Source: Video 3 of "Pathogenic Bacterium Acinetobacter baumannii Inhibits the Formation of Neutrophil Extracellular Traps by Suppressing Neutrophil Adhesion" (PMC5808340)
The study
The authors culture neutrophils isolated from the blood of healthy volunteers with A. baumannii, a gram-negative bacterium that causes hospital-acquired infections. They examine neutrophil survival, adhesion and the release of DNA as neutrophil extracellular traps (NETs), with or without the chemical stimulant PMA.

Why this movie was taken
It follows neutrophils with A. baumannii at 50 bacteria per neutrophil. The caption mentions no PMA, unlike those of the two companion movies. Neutrophils are labelled with PKH26 (red). SYTOX green (green), a DNA dye that does not cross intact membranes, is used to show extracellular DNA. No separate label for the bacteria is described. Cells are in a glass-bottom dish at 37°C in medium with 2% human serum. Single panel, confocal, one image per minute; the caption gives 0–5 h, but the file has 270 frames, so the exact end time is uncertain. No clock or scale bar is given.

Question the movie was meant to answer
What happens to neutrophils over several hours with A. baumannii, and does the green DNA signal change, when and where?

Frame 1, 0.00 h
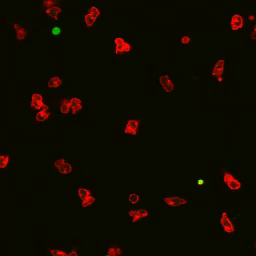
Neutrophils are short-lived blood phagocytes that crawl toward bacteria, engulf them, and kill them with granule proteins and oxidants. They can also die by releasing decondensed chromatin as NETs, classically over a few hours and often dependent on NADPH oxidase, which PMA strongly activates. Here they face *A. baumannii* at 50 per cell, apparently without PMA, so the test is whether the bacteria alone provoke DNA release, suppress it, or leave the cells to die another way. Serum probably supplies opsonins such as complement. PKH26 marks neutrophil membranes, while SYTOX reports DNA only where a membrane has failed or DNA lies outside a cell.

At the start, nearly all neutrophils are intact: PKH26 outlines their surface and some internal membrane, and their nuclei exclude SYTOX. Many are already elongated or irregular, which suggests adhesion and polarisation, and several touch in pairs or small clusters; crawling cannot be judged from one frame. Two compact SYTOX-positive bodies, one also carrying PKH26, are probably cells or remnants that died before imaging. Their DNA remains condensed, unlike a spread NET. Faint SYTOX specks beside an elongated neutrophil could be dead bacteria or DNA scraps; live bacteria would be unlabelled, so uptake cannot be seen directly.

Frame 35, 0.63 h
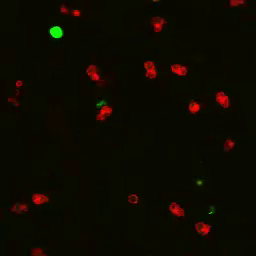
Most neutrophils are alive and crawling. They change position, shape and neighbours within minutes, while a small PKH26-ringed body stays put and acts as an immobile reference. Their nuclei still exclude SYTOX, so there is no wave of lysis or NET release.

The larger dead body swells steadily, from a little under one neutrophil width to about 1.3 widths by 0.6 h, and stays round and smooth-edged. Its brightness saturates within the first ten minutes, but the widening continues long after that, so brighter staining alone does not explain it. Its chromatin is probably decondensing inside an enclosing envelope, which suggests it was dying at the start rather than long dead. The smaller body fades in both labels together, which favours a focus shift or bleaching over loss of DNA alone.

A granular SYTOX-positive clump appears by 0.17 h and seems to travel across the dish, repeatedly beside neutrophils. Its movement with them suggests carried cargo rather than an anchored NET: probably clustered dead bacteria or DNA debris, attached to a neutrophil or inside a poorly labelled one. Uptake and killing remain unproven.

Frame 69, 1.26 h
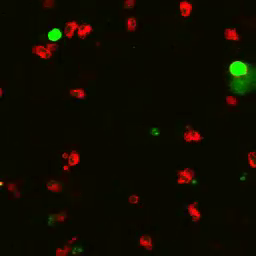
A second dead cell releases a cloud of DNA within about a minute, while most neutrophils still keep SYTOX out and keep crawling. From 1.06 to 1.13 h it sits at the edge of the field as a round, SYTOX-filled body rimmed by PKH26, with no cloud beside it. A neutrophil presses against it at 1.13 h, and by 1.15 h a bright SYTOX cloud bulges from its side, away from that contact. By 1.26 h the cloud is wider and roughly 30% dimmer while its total signal stays about the same, as a fixed amount of chromatin would look while unfolding; the corpse begins to shrink. Rounded, SYTOX-filled cells in the companion PMA movie expel clouds just as abruptly, so this is a strong NET candidate, although passive lysis or a cloud tilting into focus could look alike. Contact may have triggered the rupture or been chance. The corpse then moves toward the neutrophil's side, so a pull or drift is likelier than a push.

The first dead cell has not burst. Granular SYTOX clumps are more numerous, some against neutrophils and others without an obvious partner. Brief thread- and rod-like pieces at 0.74–0.84 h resemble chains of dead bacteria or DNA strands and could be the source of the clumps.

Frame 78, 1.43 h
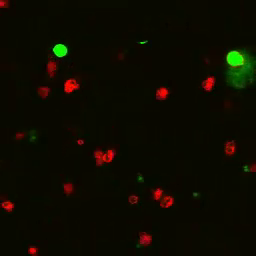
The released DNA cloud keeps spreading while the live neutrophils crawl on with SYTOX excluded, and no new whole-cell death appears. The cloud covers about a third more area than at 1.26 h, partly because more of it comes into view, and it is fainter, as chromatin would be while it unfolds. It travels with its corpse, which has lost some of its own area, so the DNA is probably still tethered.

Both large dead cells shift while the small PKH26-ringed body stays fixed, so this is not stage drift. The first jumps mostly between 1.32 and 1.34 h, toward the neutrophils lying close on that side, so they probably drag it, which implies weak attachment. It remains round and compact.

One faintly labelled neutrophil travels a long way with a granular clump staying close and often trailing it, strengthening the case for carried cargo. Another clump takes a curved, crawl-like path without a visible PKH26 partner, possibly inside a poorly labelled cell. A thin SYTOX-positive thread, apart from any neutrophil, sharpens by 1.43 h; it could be dead bacteria or a DNA strand entering focus.

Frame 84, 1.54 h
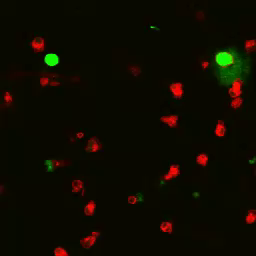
The neutrophils still keep SYTOX out while crawling, so no new cell death or NET release appears in these minutes. Two reach the edge of the diffuse DNA cloud by 1.54 h, but contact alone does not show attraction or clearance. Corpse and cloud move together again, and the cloud roughly holds its size while thinning slightly, as tethered chromatin would. The first dead cell also shifts, with neutrophils close by that could drag or nudge it.

The faint neutrophil reverses direction, and its SYTOX-positive clump ends up trailing it, as expected for cargo held or dragged at the rear. Another clump curves around the small PKH26-ringed body that had stayed fixed until now. That body is displaced by a fraction of its width just as the clump brushes past, with no labelled neutrophil yet touching it, which fits an unseen, poorly labelled neutrophil carrying the clump. A third spot stays put, probably stuck to the glass. The thread turns, travels, fades and reappears, so it is probably loose bacteria or DNA passing through focus rather than an anchored NET strand.

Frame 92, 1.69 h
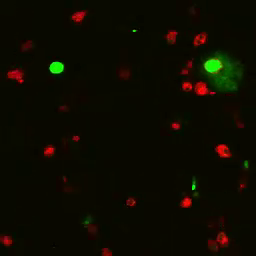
The neutrophils keep crawling and no new cell death appears, but several now gather briefly at the edge of the DNA cloud. One overlaps it at 1.56 h, and three press together along its border at 1.64 h before spreading apart, leaving two close by at 1.69 h. This may be attraction to the corpse, or chance in a motile crowd. Neutrophil swarms known from other work build up over time, whereas this cluster breaks up within minutes.

The cloud stretches as its corpse moves away. From about 1.6 h its far end hardly shifts while the corpse travels on by about one neutrophil width, so that end has probably stuck to the glass. The cloud also covers more area than at 1.54 h and is slightly thinner, so the neutrophils are not visibly clearing it.

Another SYTOX-positive clump travels toward the cloud, mostly behind a neutrophil, adding to the evidence for cargo held at the rear. From 1.60 h a rod about one neutrophil long enters, turning almost every minute as it moves inward. It is probably a loose chain or filament of membrane-damaged bacteria; an anchored NET strand would not tumble like this, though a free DNA fragment could.

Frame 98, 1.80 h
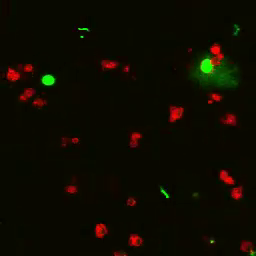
Neutrophils now crawl into the tethered DNA cloud as well as along its edge, and the cloud changes shape. Two press below the corpse at 1.73–1.75 h, one overlaps the cloud at 1.77 h, and by 1.80 h a small group sits against the corpse's opposite side. These repeated visits make attraction to the dead cell more plausible, but the group keeps changing and no stable swarm builds.

From 1.77 h the cloud extends around the far side of the corpse, which itself narrows where neutrophils meet it. Probably they are pushing and stretching soft, loosened chromatin; continued unfolding or a tilt of the corpse could look similar. Their passage does not visibly remove the DNA.

The first dead cell shifts again, mostly at 1.77–1.78 h, staying compact. Live neutrophils still exclude SYTOX, with no new death. The rod fades and returns at new angles, and a second, curved filament appears by 1.80 h; drifting chains of dead bacteria remain the likeliest explanation.

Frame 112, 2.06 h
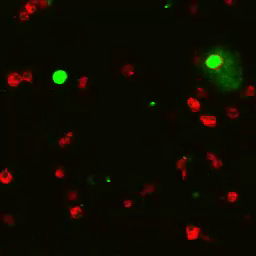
The neutrophils leave the dead cell they had gathered around, and it springs back, showing how soft its chromatin is. The group pressing on the corpse is gone by 1.84 h and the corpse is round again, which supports a squeeze by neighbours over a tilt. Two neutrophils then sit at the far end of the DNA cloud at 1.84–1.90 h, where it is drawn into a tapered, faintly streaked tail. Once they have moved off, the cloud is shorter and swung to one side by 2.06 h. It probably is a compliant, tethered chromatin mass deformed by traffic, with no sign of steady spreading. The departures weaken the case for lasting attraction.

The first dead cell moves after a neutrophil presses against it at 1.93 h, in the direction away from that contact. It looks slightly larger but stays smooth-edged. Live neutrophils still exclude SYTOX and none newly dies. A rod at 1.90 h looks segmented, favouring a chain of dead bacteria over a DNA strand.

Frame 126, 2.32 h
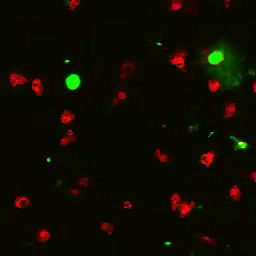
Most neutrophils keep crawling with SYTOX excluded, but one newly arrived SYTOX-positive body is ambiguous. It enters from the edge at 2.23 h, and by 2.32 h shows a compact core where PKH26 and SYTOX overlap, with thin arms. It may be a neutrophil carrying clustered dead bacteria, since the arms resemble the loose rods, or a small dying cell trailing DNA. Its membrane failure was not seen.

Neutrophils also dislodge the small SYTOX spot that had been stuck in place. They crowd over it from 2.19 h, and at 2.27 h a compact body with both labels shines between them, a short way off. It is probably the small dead body seen at the start, moved and back in focus.

A neutrophil reaches the far end of the tethered DNA cloud at 2.10 h, and the cloud is drawn toward it by 2.16 h. Others overlap the cloud at 2.19–2.23 h, and specks appear along its far end, perhaps caught bacteria or condensed strands; digestion is unproven. A neutrophil sits against the first dead cell from about 2.14 to 2.27 h and the corpse shifts away, fitting a push. That corpse is still swelling, now about 1.6 neutrophil widths across. Loose rods are often more numerous, suggesting more membrane-damaged bacteria.

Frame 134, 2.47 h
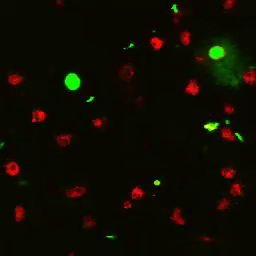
The live neutrophils keep crawling and excluding SYTOX, so there is still no wave of lysis or NET release. The ambiguous PKH26- and SYTOX-positive body brightens from 2.38 h, showing short, rod-like projections. It stays nearly in place until 2.42 h, then shifts about a cell width by 2.45 h as a neutrophil arrives on one side, away from that contact. A push is likelier than crawling, so this is probably a clump of dead bacteria stuck to membrane debris or a small dead cell, though a neutrophil loaded with bacteria remains possible.

The smaller, round body carrying both labels separates from the neutrophils around it by 2.36 h and then travels behind one of them. It is too small for a typical whole neutrophil and is probably a membrane-wrapped dead-cell fragment, perhaps dragged along.

Neutrophils press beside the tethered corpse at 2.38 h, then mostly disperse. Its DNA cloud persists without clear spreading or loss, so the earlier patchiness was probably not progressive digestion. The first dead cell stays smooth but keeps swelling, to about 1.7 neutrophil widths, still without releasing a cloud. Rods keep tumbling through, some curved, as expected for loose bacterial chains.

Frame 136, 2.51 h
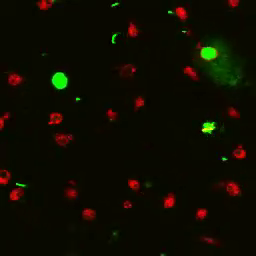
The live neutrophils keep crawling and excluding SYTOX, with no new death, but the tethered chromatin now stretches. The corpse shifts while the cloud's speckled far end stays almost still, so this end is probably stuck to the glass. The neutrophil beside that end has left by 2.51 h, and PKH26-positive material reaches the corpse's opposite side, so traction or a push is possible, but further unfolding isn't needed.

The first dead cell moves the same way, faster after 2.49 h, with no labelled neutrophil touching it. The stationary ringed cells exclude stage drift, so fluid flow or a poorly labelled cell may contribute, and my earlier pushing explanation cannot cover all its movement.

The small double-labelled body dims in both labels while staying near its neutrophil, fitting a towed fragment leaving focus. The spiky clump turns and becomes more compact after its neighbouring neutrophil departs, again suggesting passive bacteria or debris. One neutrophil near the edge shows a crisp PKH26- and SYTOX-free void, perhaps its nucleus or a vacuole.

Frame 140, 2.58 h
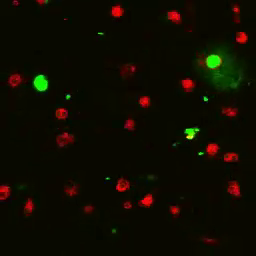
The first dead cell is now carried about one of its own, swollen diameters in four minutes, with no labelled neutrophil touching it. The spiky clump drifts the same way, fastest after 2.57 h, also without visible contact, while the tethered corpse moves back and forth and ends up nearer its cloud's far end. The stationary ringed cells hold still, and such mixed motion makes one uniform flow an unlikely cause. Poorly labelled neutrophils may drag some of this debris, though local currents remain possible.

The tethered chromatin shortens again as its far end barely moves, fitting a soft mass anchored there, perhaps also pushed by the PKH26-positive material on the corpse's opposite side.

The small double-labelled body brightens, then dims almost in place, and its neutrophil moves off by 2.58 h without it. Focus change is likely, and the idea that it is towed is weakened.

A rod touches paired neutrophils at 2.57 h; only a short piece lies beside one a minute later. Tilt could explain this, so capture is unproven. Live neutrophils still exclude SYTOX.

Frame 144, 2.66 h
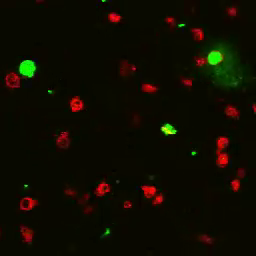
The neutrophils crawl past loose bacterial rods without visibly capturing them. The short piece beside a neutrophil at 2.58 h lengthens into a segmented rod by 2.60 h, shrinks to a spot at 2.64 h, and is left behind as the cell moves on. This favours tilt over capture. Another rod beside a hollow-looking neutrophil also stays outside when they separate. A small SYTOX-positive speck overlaps a neutrophil at 2.62–2.64 h and could be ingested dead bacteria, but overlap alone cannot show that.

The first dead cell, now rough-edged, moves toward and then past a PKH26-ringed neutrophil, most after 2.64 h, while the spiky clump drifts and turns without visible contact. Both are probably loosely attached debris carried by currents or poorly labelled cells.

PKH26-positive material beside the tethered corpse becomes a compact body by 2.64 h, probably a small neutrophil or fragment entering focus. The cloud's far end stays put, and no live neutrophil becomes SYTOX-positive throughout.

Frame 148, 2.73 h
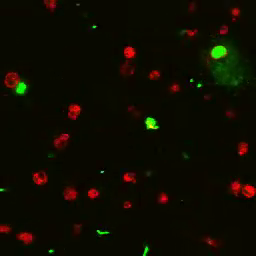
The first dead cell's SYTOX-positive body shrinks sharply against the ringed neutrophil it had reached. It is notched by 2.68 h and smaller by 2.71 h, and by 2.73 h it has rounded the neutrophil's edge while that cell stays put. The corpse may be fragmenting or losing chromatin, but its size swings from one minute to the next, so it could also be rolling so that the confocal section cuts a narrower slice. No DNA cloud spreads from it and no SYTOX appears within the neutrophil, so neither NET release nor engulfment is shown.

Neutrophils still pass loose rods without capturing them. A long rod lies beside a hollow-looking neutrophil at 2.68–2.70 h, but the cell moves off one way while the rod drifts the other and fades. A second rod appears behind the same cell from 2.70 h and dims by 2.73 h, so the pair could be mistaken for one rod held throughout.

The PKH26-positive body beside the tethered corpse loses its compact form by 2.68 h, while the DNA cloud persists with its far end fixed. Live neutrophils keep crawling and excluding SYTOX, without new death.

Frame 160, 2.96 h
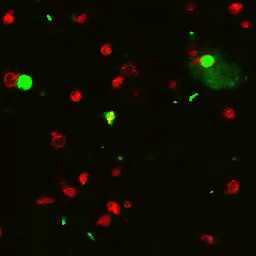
The first dead cell is largely intact: its earlier shrinkage was probably a focus effect. Its SYTOX-positive body dwindles at 2.77 h and vanishes at 2.81 h, while the ringed neutrophil beside it stays put. It returns as a ragged patch at 2.84 h and is large and round again by 2.96 h. Chromatin would not break up and reassemble like this, so fragmentation or DNA loss is unlikely. The corpse probably rolled out of the confocal plane and back, though a second dead cell arriving is possible.

The tethered corpse holds fairly still until a neutrophil presses against it at 2.92 h. By 2.96 h it has shifted toward that side with PKH26-positive material still touching it, which suggests pulling. Its DNA cloud swings and elongates while its far end hardly moves, again as soft, anchored chromatin would.

Rods come close to several neutrophils, but none can be followed as staying with one cell, so uptake remains unproven. The spiky clump keeps drifting after its neighbour leaves. Live neutrophils still crawl and exclude SYTOX.

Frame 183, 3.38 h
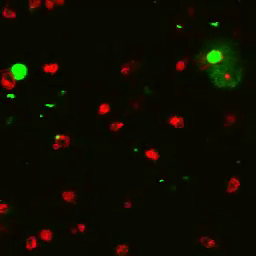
A neutrophil crawls through the released DNA and leaves a piece of membrane behind. It enters at the cloud's far end at 3.10–3.12 h, cuts across it at 3.14–3.18 h, opening a notch, and comes out on the side by 3.20 h. The far end stays stuck and the cloud is not visibly cleared. A faint PKH26 streak in its path becomes a compact spot by 3.27 h, probably a membrane fragment caught in sticky chromatin.

The small, round body carrying both labels drifts up to a stationary ringed cell by 3.12 h and blurs beside it. A faint SYTOX tint then shows inside that cell at 3.23–3.31 h, and by 3.38 h a compact double-labelled body sits at its opposite rim. This is probably the same dead fragment passing over or under the cell and sticking to it; membrane leakage is less likely.

The spiky clump travels in one general direction and is gone after 3.23 h, mostly without visible contact, favouring drift or an unseen carrier. The first dead cell stays smooth against its ringed neighbour and has swollen to nearly two neutrophil widths, still without bursting. The other neutrophils show no clear SYTOX entry, so there is still no NET wave.

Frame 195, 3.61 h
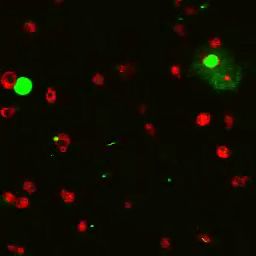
The neutrophils still crawl and exclude SYTOX, and one now gives the strongest candidate for bacterial capture. A neutrophil that stays almost in place carries a SYTOX-positive rod over its body from 3.42 h, still aligned with it at 3.61 h while free rods tumble past. The rod is probably dead bacteria bound to or inside the cell; without depth information, uptake remains unproven.

The bright body on the stationary ringed cell stays at its rim, and the cell's interior shows no growing SYTOX signal. It carries PKH26 as well as SYTOX, so it is more likely a membrane-wrapped dead-cell fragment stuck to the surface than bare bacteria, and leakage of the neutrophil itself is unlikely.

The first dead cell slides around its ringed neighbour, mostly by 3.46 h, and remains round and in contact, as if stuck to it.

A neutrophil reaches the tethered corpse by 3.49 h, and one sits beside it by 3.61 h. The DNA cloud shifts partly to the corpse's other side while its far end stays anchored. The PKH26 spot there barely moves, so it is more likely a trapped membrane fragment than a crawling cell's tip.

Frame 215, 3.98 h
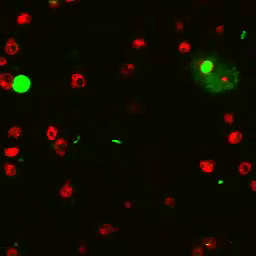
At nearly 4 h the neutrophils are still crawling and excluding SYTOX. In the companion PMA movie clouds fill much of the field by this stage, and in another study human neutrophils began to release NETs about 3 h after meeting clinical *Acinetobacter*, to an extent that varied with strain [PMC5496873]. These bacteria alone are not triggering a comparable wave here; the movie cannot tell whether they suppress it.

The bacterial-capture candidate holds: the SYTOX-positive rod stays with the same slow neutrophil as other cells come and go. It fades at about 3.85 h but is bright within the cell's outline again by 3.92–3.98 h. Return argues for tilt or focus over breakdown, and the long association favours binding or uptake over chance overlap. The double-labelled body on the stationary ringed cell also nearly vanishes at 3.85 h, is bright at 3.92 h, then dims again, as a loosely attached fragment moving through focus would.

The tethered corpse stays put until 3.85 h, then shifts toward its cloud's anchored end without clear neutrophil contact. The shorter cloud again suggests slack, soft chromatin; elastic recoil or a weak current may have moved it. The trapped PKH26 spot persists, and nothing is visibly clearing the DNA.

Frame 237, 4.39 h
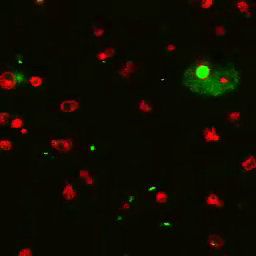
A passing neutrophil displaces the first dead cell while the living neutrophils go on crawling and excluding SYTOX. The corpse stays round, bright and pressed to its ringed neighbour through 4.33 h, when a neutrophil arrives at its edge. At 4.35 h that neutrophil occupies the corpse's place and the corpse is gone from the plane; by 4.39 h the neutrophil has moved off and a small, dim SYTOX haze remains. Probably the neutrophil crawled beneath it and lifted or rolled it out of focus, as a corpse only stuck to its neighbour would allow. Rupture is possible, but no large DNA cloud spreads.

The capture candidate's rod is clear again at 4.05–4.11 h, then shortens to a bright spot that is still in the cell at 4.39 h. This favours tilting over digestion, and the continued association supports binding or uptake. The double-labelled body on the stationary ringed cell brightens and fades repeatedly, then is gone by 4.35–4.39 h, as a loosely held membrane fragment moving through focus would.

The tethered chromatin becomes two-lobed around its corpse, while its far end and trapped PKH26 spot hardly move, again suggesting deformation rather than new release.

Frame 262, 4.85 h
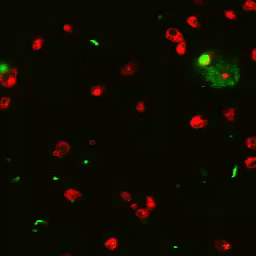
By nearly 5 h the bacteria have still not driven a NET wave: the living neutrophils keep crawling and excluding SYTOX. The capture candidate's bright spot disappears between 4.44 and 4.46 h, when a passing neutrophil comes close and the cell's outline blurs. A faint trace is back inside it by 4.85 h, so focus loss is likelier than release or digestion.

The first dead cell is compact again at 4.42–4.50 h, then sinks to a haze and is lost. A faint glow next shows on its ringed neighbour's outer side, and at 4.85 h a bright body lies there, cut by the edge of the field. The corpse has probably rolled around or over its neighbour, which argues against rupture.

The tethered corpse stays large and round until 4.78 h. By 4.85 h it looks much smaller, with PKH26-bearing material capping it from 4.81 h, and it has shifted away from the cloud's anchored end. A neutrophil was probably pressing or tilting it. The cloud loses its second lobe, yet its trapped PKH26 spot holds still, so DNA loss is unproven.

The double-labelled fragment on the stationary ringed cell sits at its old place at 4.48–4.50 h and on the opposite side from 4.57 h, as if it had rolled across; the cell's interior stays SYTOX-free.

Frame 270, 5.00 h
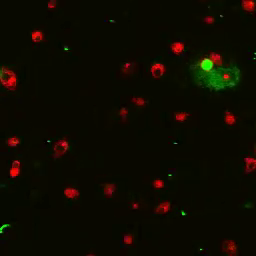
By 5 h the neutrophils are still crawling with SYTOX shut out, so this crowd of bacteria has not provoked a NET wave. A hollow-looking neutrophil separates from its neighbour and migrates away, its void still SYTOX-free.

The slow neutrophil that had carried a rod for about an hour shows its cargo again: a bright SYTOX-positive streak lies within its outline at 4.87–4.89 h and 4.93–4.96 h as the cell shifts position, then dims by 5.00 h. Moving with the cell again suggests bound or ingested bacteria, although depth is unknown.

The tethered corpse partly regains its round form at 4.89–4.91 h and moves back toward its cloud, supporting tilt or lift over DNA loss, but it is smaller again by 5.00 h. The cloud fills in on the near side while its far end and trapped PKH26 spot stay put. A neutrophil reaches the cloud's edge by 4.93 h, follows its border and touches the corpse by 5.00 h, without visibly removing DNA.

The first dead cell fades to a glow at the edge of the field after 4.85 h without spreading DNA, so it has left the plane or the field. A faint SYTOX patch crosses the stationary ringed cell's edge at 4.93–4.94 h just after a rod passed close by, so a drifting bacterium explains it better than leakage.

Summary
Neutrophils crawl, contact microbes and can die by lysis or NET release. SYTOX reports DNA only where membranes have failed or DNA is extracellular. At 0.00 h nearly all are intact, many polarised or paired, with two small SYTOX-positive bodies. The larger swells from under one to nearly two neutrophil widths by about 3.2 h, round and smooth, without seeming to burst. A second dead cell enters by 1.06 h and, between 1.13 and 1.15 h, just after a neutrophil touches it, abruptly releases a DNA cloud. The cloud spreads and thins while its corpse shrinks, its far end sticks from about 1.6 h, and it persists to 5.00 h. Neutrophils visit and deform it; one crosses it at 3.12–3.20 h and leaves a PKH26 fragment. Both corpses shift and change apparent size, probably through pulling, pushing, drift and rolling through the confocal plane. SYTOX-positive rods, probably membrane-damaged bacteria, become common after about 2.2 h. Most tumble past, but one stays with a slow neutrophil from 3.42 to 4.44 h, and a signal returns in that cell by 4.87 h. Throughout, living neutrophils keep moving and excluding SYTOX.

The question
Over 5 h with *A. baumannii*, most visible neutrophils remain motile and intact, without a NET wave. SYTOX signal changes locally: one early corpse swells (0.00–3.2 h), one DNA cloud bursts from a dead cell (1.13–1.15 h), and rods become more numerous (from under one free rod or speck per frame early to about six at 2.2–2.5 h and eight at the end). The 0.00, 1.26, 1.69, 3.38 and 5.00 h frames show this. The cloud is the only clear NET-like release: rounded, SYTOX-filled cells in the companion PMA movie burst equally abruptly, though passive lysis remains possible. SYTOX covers at most about 2% of this field, against about 24% at the end with PMA alone and 8% with PMA plus bacteria. The movie answers clearly for this plane and field, but only partly overall: cells enter and leave, so survival cannot be counted, and without PMA it cannot itself separate suppression from failure to induce NETs. Another study saw NETs begin after about 3 h with clinical *Acinetobacter*, depending on strain [PMC5496873].

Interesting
First, two dead cells take opposite courses: one swells for hours without visible release, the other bursts within a minute and then deflates. In PMA-treated neutrophils, swelling chromatin is known to rupture the membrane [PMC6138659]. The burst and spread are well supported; NET identity and the role of neutrophil contact are uncertain, from one event. Stain for citrullinated histone and elastase, then add DNase during z-stack imaging, which would also show why neutrophils do not clear the cloud.

Second, SYTOX-positive rods accumulate, many as long or segmented as chains. Neutrophil products, serum or culture stress could be damaging bacteria. I am fairly confident in the increase, less in bacterial identity or cause. Use fluorescent bacteria with a viability dye, with and without neutrophils or serum; z-stacks would also test the capture candidate.

Third, PKH26 outlines many neutrophils at 0.00 h but fills them more within the first half hour or so, while the cells become somewhat rounder. This could mean membrane internalisation and weaker adhesion. Confidence is low, since a focus shift or cell turnover could mimic it. Compare bacteria-free cells using z-stacks, a surface stain and a wash-off adhesion assay.

